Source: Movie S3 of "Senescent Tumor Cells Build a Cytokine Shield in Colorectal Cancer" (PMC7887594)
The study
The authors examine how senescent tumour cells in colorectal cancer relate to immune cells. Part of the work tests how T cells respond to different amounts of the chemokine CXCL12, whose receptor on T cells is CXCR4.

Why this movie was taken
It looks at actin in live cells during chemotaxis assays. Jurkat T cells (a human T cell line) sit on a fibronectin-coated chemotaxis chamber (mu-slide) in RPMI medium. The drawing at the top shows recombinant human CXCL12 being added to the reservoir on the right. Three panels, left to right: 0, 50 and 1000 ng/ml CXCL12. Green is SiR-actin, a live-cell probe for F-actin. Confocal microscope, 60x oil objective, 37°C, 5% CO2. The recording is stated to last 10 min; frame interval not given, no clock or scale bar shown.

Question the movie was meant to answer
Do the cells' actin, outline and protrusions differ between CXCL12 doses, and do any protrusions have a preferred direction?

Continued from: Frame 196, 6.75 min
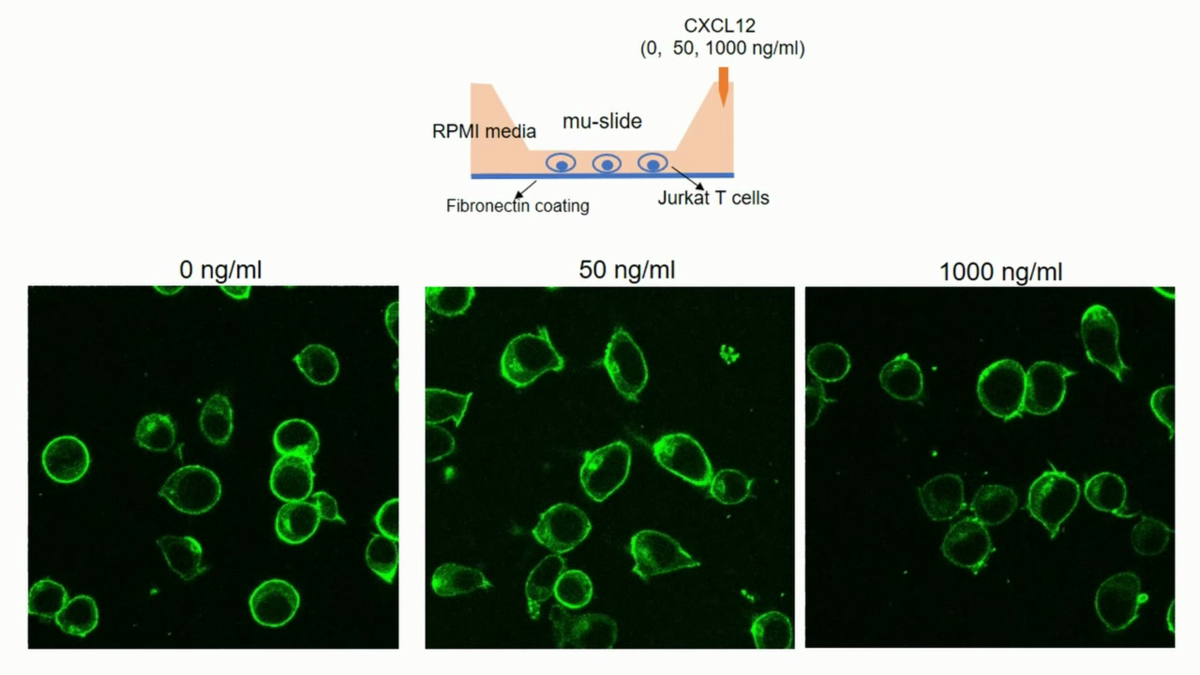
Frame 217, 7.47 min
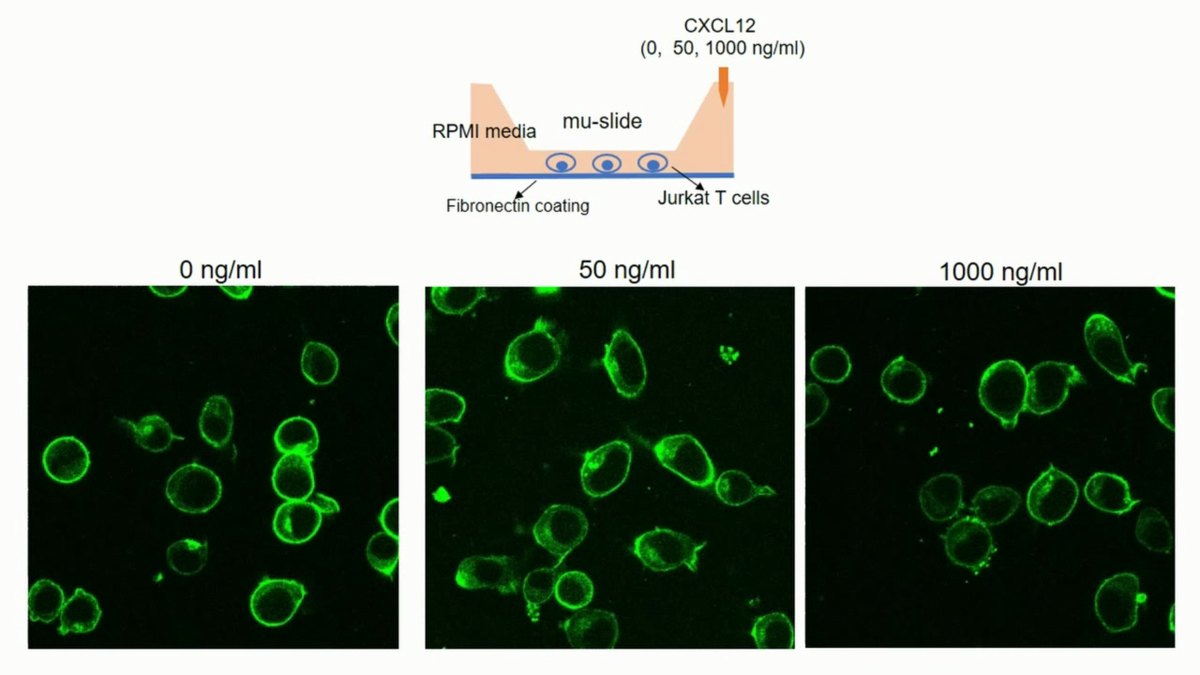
Jurkat cells at 50 ng/ml are now dismantling several of the reservoir-facing sites they had just consolidated, so the agreement at 6.75 min was short-lived for protrusions. The two-horned cell resorbs its reservoir-facing horn within about 20 s while its other horn becomes a ruffled tuft, as expected if two actin sites compete and the aligned one can lose. The far-edge cell's blunt front smooths into a round cortex, and a long taper spreads into a broader, multi-pointed end still facing the reservoir. The newcomer does not stall: it crawls about a third of a diameter onward, F-actin packed at its rear as its pointed front spreads into a ruffle. The small cell touching the elongated one on its reservoir side extends a knob-ended process toward the reservoir, and another sends a thin process to a neighbour below, again suggesting a role for contact.

At 1000 ng/ml, one paired cell grows a spiky reservoir-facing tip while its partner forms a knob elsewhere. A nearby cell keeps its reservoir-facing process as its neighbour rounds up, so aligned protrusions are not specific to 50 ng/ml.

Without CXCL12, one small cell extends opposing processes, the longer pointing away from the reservoir, while others round up.

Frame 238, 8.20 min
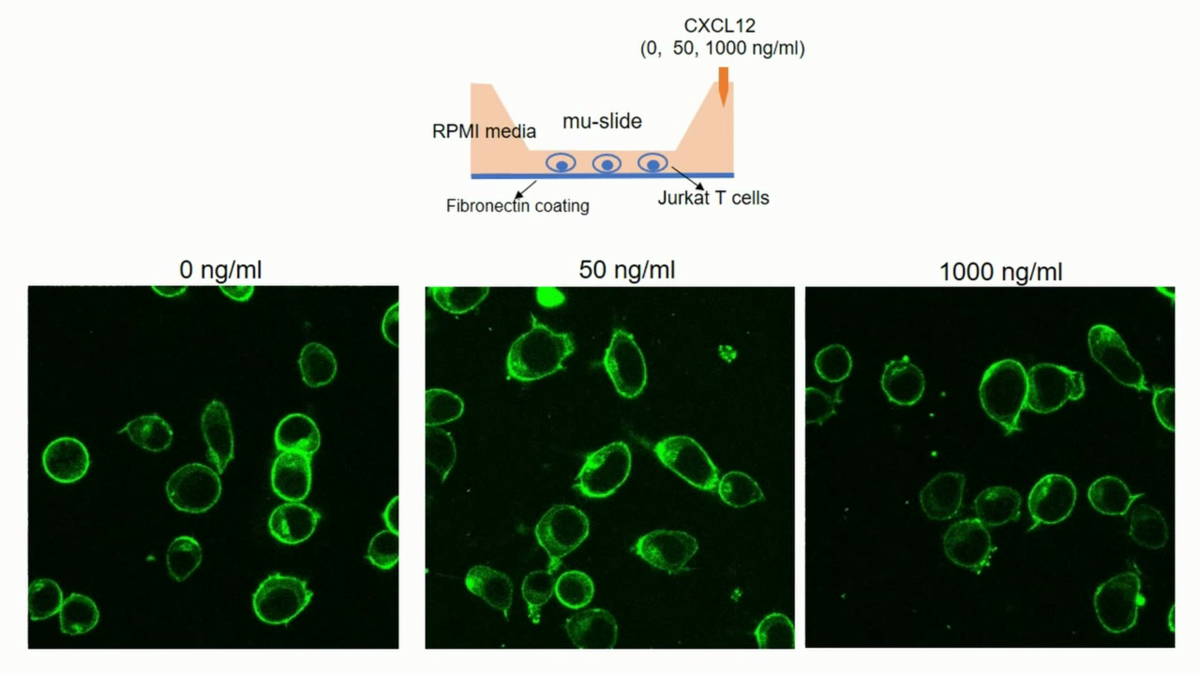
Jurkat cells are again rebuilding actin at sites they had recently lost. At 50 ng/ml, the two-horned cell, having dropped its reservoir-facing horn, regrows spikes on that flank within about 15 s. It then broadens the whole side into a spiky, blunt edge, so its polarity memory outlasts a retraction, perhaps through lingering Rac activity or adhesion there. The newcomer turns: its ruffled reservoir-side edge is replaced by a point angled off to one side, and the body follows while F-actin stays dense at the rear, where a thin trailing strand, probably a retraction fibre, appears. It steers by moving its front while keeping its rear. The small cell touching the elongated one shortens its knobbed process to a point.

Without CXCL12, the lobe beside the lower stacked cell shrinks into that cell's edge within about 20 s, leaving a small spike. This swings back toward my first reading, that it was the cell's own protrusion, although loss of focus is possible. A cell below raises several spikes, and an elongated cell stretches onto its neighbour.

At 1000 ng/ml, one paired cell broadens its reservoir-facing tip into a blunt edge while another draws a tail away. Aligned protrusions still occur at both CXCL12 doses, and net creep toward the reservoir is by now larger at 50 ng/ml.

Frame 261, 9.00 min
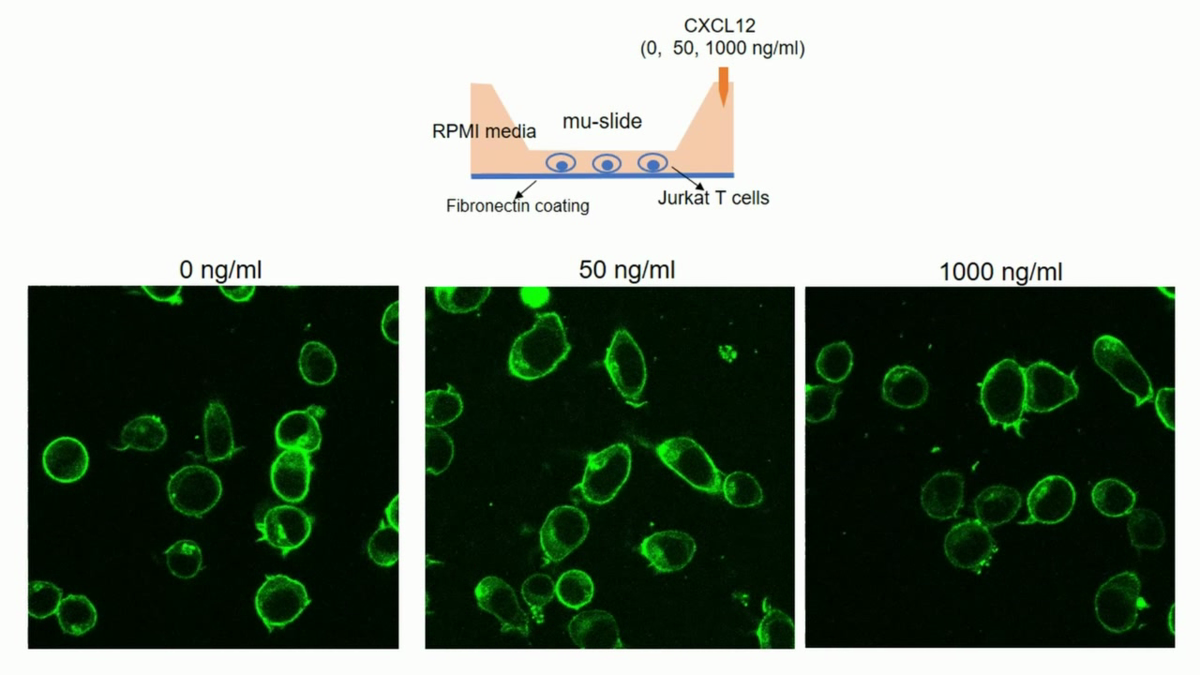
Jurkat cells without CXCL12 are now starting protrusions on opposing sides of neighbouring cells, so spontaneous activity sets no common direction. In the stack, the top cell pushes out a small bud on its upper, reservoir-facing side that becomes a ruffled knob within about 20 s and stays. The lowest cell loses its small reservoir-side spike and raises a spiky, actin-rich cluster on the opposite flank, as expected if a new Rac/Arp2/3 site replaces an old one. The elongated cell splays spikes at its base.

At 50 ng/ml, the two-horned cell resorbs its horns and spikes, leaving an angular but smoother edge. Its internal actin stays on the side away from the reservoir, so its front is labile while its rear is not. A cell withdraws its process from the neighbour below, while another grows a thin tail with a curved foot.

At 1000 ng/ml, one paired cell sprouts several downward spikes while its partner narrows its blunt edge to a reservoir-facing point. Another loses its reservoir-side spike and rounds up, and the crawling edge cell keeps its pointed front and actin-rich rear. Protrusions turn over at every dose without sustained alignment, so the lasting directional cue lies in where the rear is held.

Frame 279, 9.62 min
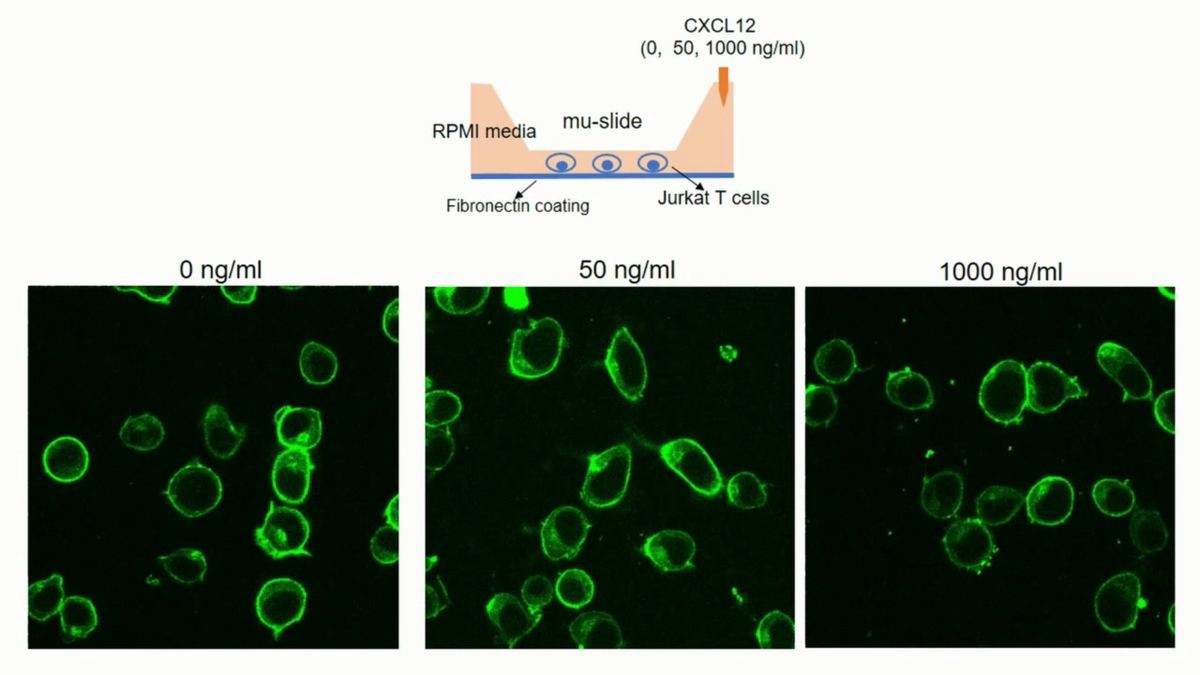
Jurkat cells without CXCL12 are still switching protrusive sites, and one replaces its site with another on the far side. The top stacked cell draws its reservoir-facing knob down to a corner within about 20 s, then raises a curved process on its opposite shoulder, so the knob I described as staying was only briefly stable. The lower stacked cell fills its spiky cluster into a broad, actin-rich sheet facing away from the reservoir, probably as branched assembly joins the spikes. It also keeps a thin spike on its lower edge.

At 50 ng/ml, the uppermost large cell forms a notched, horned edge away from the reservoir, the tail with the curved foot is resorbed, and the small cell touching the elongated one raises a short reservoir-side spike.

At 1000 ng/ml, one paired cell resorbs its downward spikes while its partner keeps a reservoir-facing tip, briefly spread into a ruffle. The crawling edge cell blunts its pointed front, and another grows angular.

Near the end, protrusions still show no dose-specific direction, but the bodies do. At 50 ng/ml several cells now lie half to one diameter nearer the reservoir than at the start, while shifts are smaller at 1000 ng/ml and average out without CXCL12.

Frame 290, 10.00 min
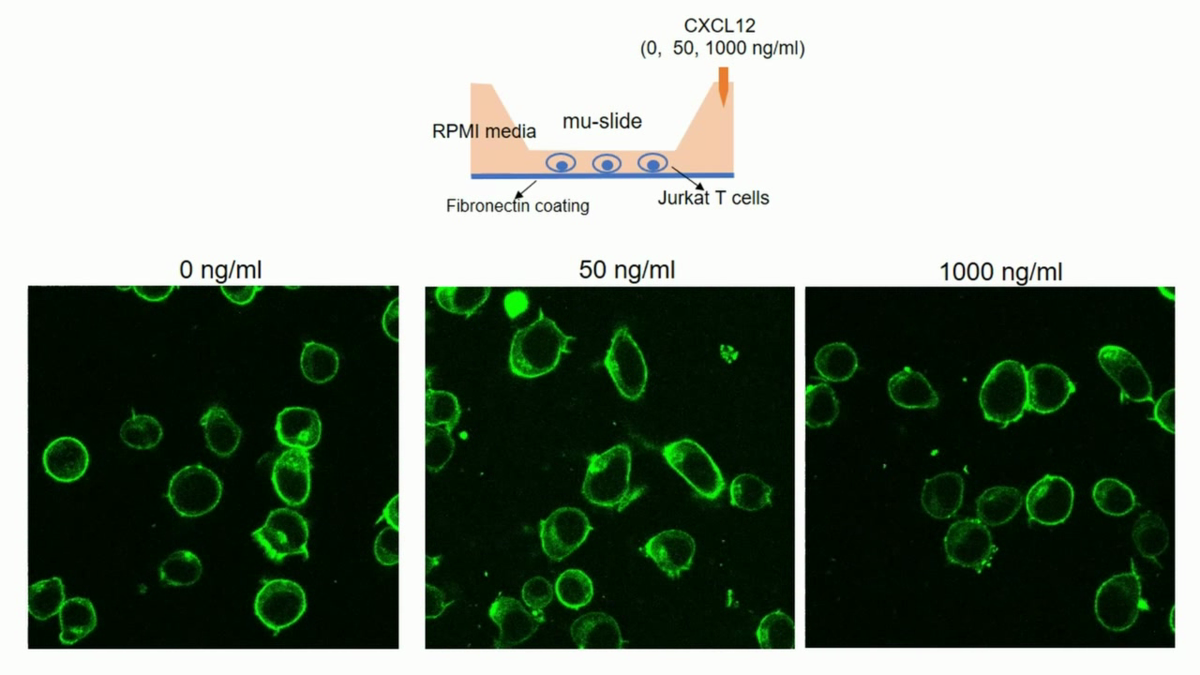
Jurkat cells at 50 ng/ml show renewed reservoir-side actin activity as the recording ends. The uppermost large cell largely fills its notch on the far side, while its reservoir-facing shoulder ruffles and resolves within about 10 s into several sharp spikes. Its protrusive site has thus moved around the cortex, plausibly as local Rac/Arp2/3 activity shifts. A lower cell sharpens a spike on the same side, and a thin F-actin sheet appears along the lower reservoir-side flank of an egg-shaped cell, probably its own.

At 1000 ng/ml, the paired cell retracts its reservoir-facing tip to a small nub, while another tapers obliquely toward the reservoir and a lower cell raises an upward spike.

Without CXCL12, the top stacked cell resorbs its curved process and the round cell below the stack shortens its tail, but the lower stacked cell's sheet becomes a ragged, actin-rich ruffle facing away.

Protrusions at 50 ng/ml have aligned before and collapsed within a minute. More lasting is the rear: most cells there end, as they began, with internal actin away from the reservoir, and five of eight tracked cells have crept toward it by 0.4 to 1.1 diameters. CXCL12 may bias polarity and slow travel more than it fixes any one protrusion.

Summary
Jurkat T cells keep an F-actin cortex under the membrane and locally rebuild it into spikes, ruffles and tapered ends. From other work, CXCL12 acts through CXCR4 and Gi to steer Rac/Arp2/3 pushing, with myosin retracting elsewhere; only F-actin is seen here. At 0.00 min, cells without CXCL12 were mostly round, more cells at 50 ng/ml were egg- or teardrop-shaped, and those at 1000 ng/ml were mixed. Protrusions then turned over within tens of seconds at every dose. At 50 ng/ml they leaned toward the reservoir at 2.63, 6.75 and 10.00 min, but the earlier alignments collapsed (7.47 min).

Beneath this turnover, bodies moved slowly. At 50 ng/ml, five of eight cells tracked throughout crept toward the reservoir by 0.4 to 1.1 diameters, past fixed debris and a round cell that stayed put. At 1000 ng/ml the mean shift was about 0.2 diameter the same way. Without CXCL12 shifts averaged zero, although one small cell crawled about two diameters, partly away. Stably polarised crawlers entered the field at 50 ng/ml (5.95 to 8.20 min) and 1000 ng/ml (4.50 to 10.00 min), each with a pointed, ruffling front and a rounded, actin-rich rear.

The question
Partly. Outlines differ modestly: cells at 50 ng/ml are more often elongated, while round cells are common without CXCL12 and 1000 ng/ml is mixed. Cortical actin, spikes and broad ruffled sheets occur at every dose, including without CXCL12 (5.95, 9.62 min), so they do not separate the doses. Protrusions at 50 ng/ml favour the reservoir only briefly, and aligned ones also appear at 1000 ng/ml. Two slower signs are clearer. Net creep is greatest at 50 ng/ml, and internal actin lies away from the reservoir in seven of eight cells there, steadily for 10 min; at 1000 ng/ml it leans the same way, and without CXCL12 its direction varies between cells. With one field per dose and no measured gradient this is suggestive, and repulsion at 1000 ng/ml is not shown.

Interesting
First, cells at 50 ng/ml seem to hold a rear more firmly than a front. The internal patch is probably near the centrosome, which sits behind the nucleus in migrating T cells (PMC2808253) and whose position correlates with the polarity axis after CXCL12 (PMC12457651). I am fairly sure of the patch and creep, less of the cause, since flow could push loosely attached cells. A centrosome label with a reversed gradient, uniform CXCL12 and the CXCR4 blocker AMD3100 would test this.

Second, some cells rebuild protrusions on a flank that had retracted, as the two-horned cell did between 7.47 and 8.20 min. This could be local polarity memory from lingering Rac activity or adhesion. I have low to moderate confidence, as it later smoothed. A Rac biosensor with an adhesion marker, scored against chance recurrence, would test it.

Third, a round cell without CXCL12 and another at 50 ng/ml stay round and within about a tenth of a diameter of their starting places throughout, beside active neighbours; in the second, internal actin does not face away from the reservoir. Low CXCR4, weak adhesion, cell-cycle stage or poor viability could explain it; live CXCR4, viability and cell-cycle labels, plus adhesion imaging, would separate these.

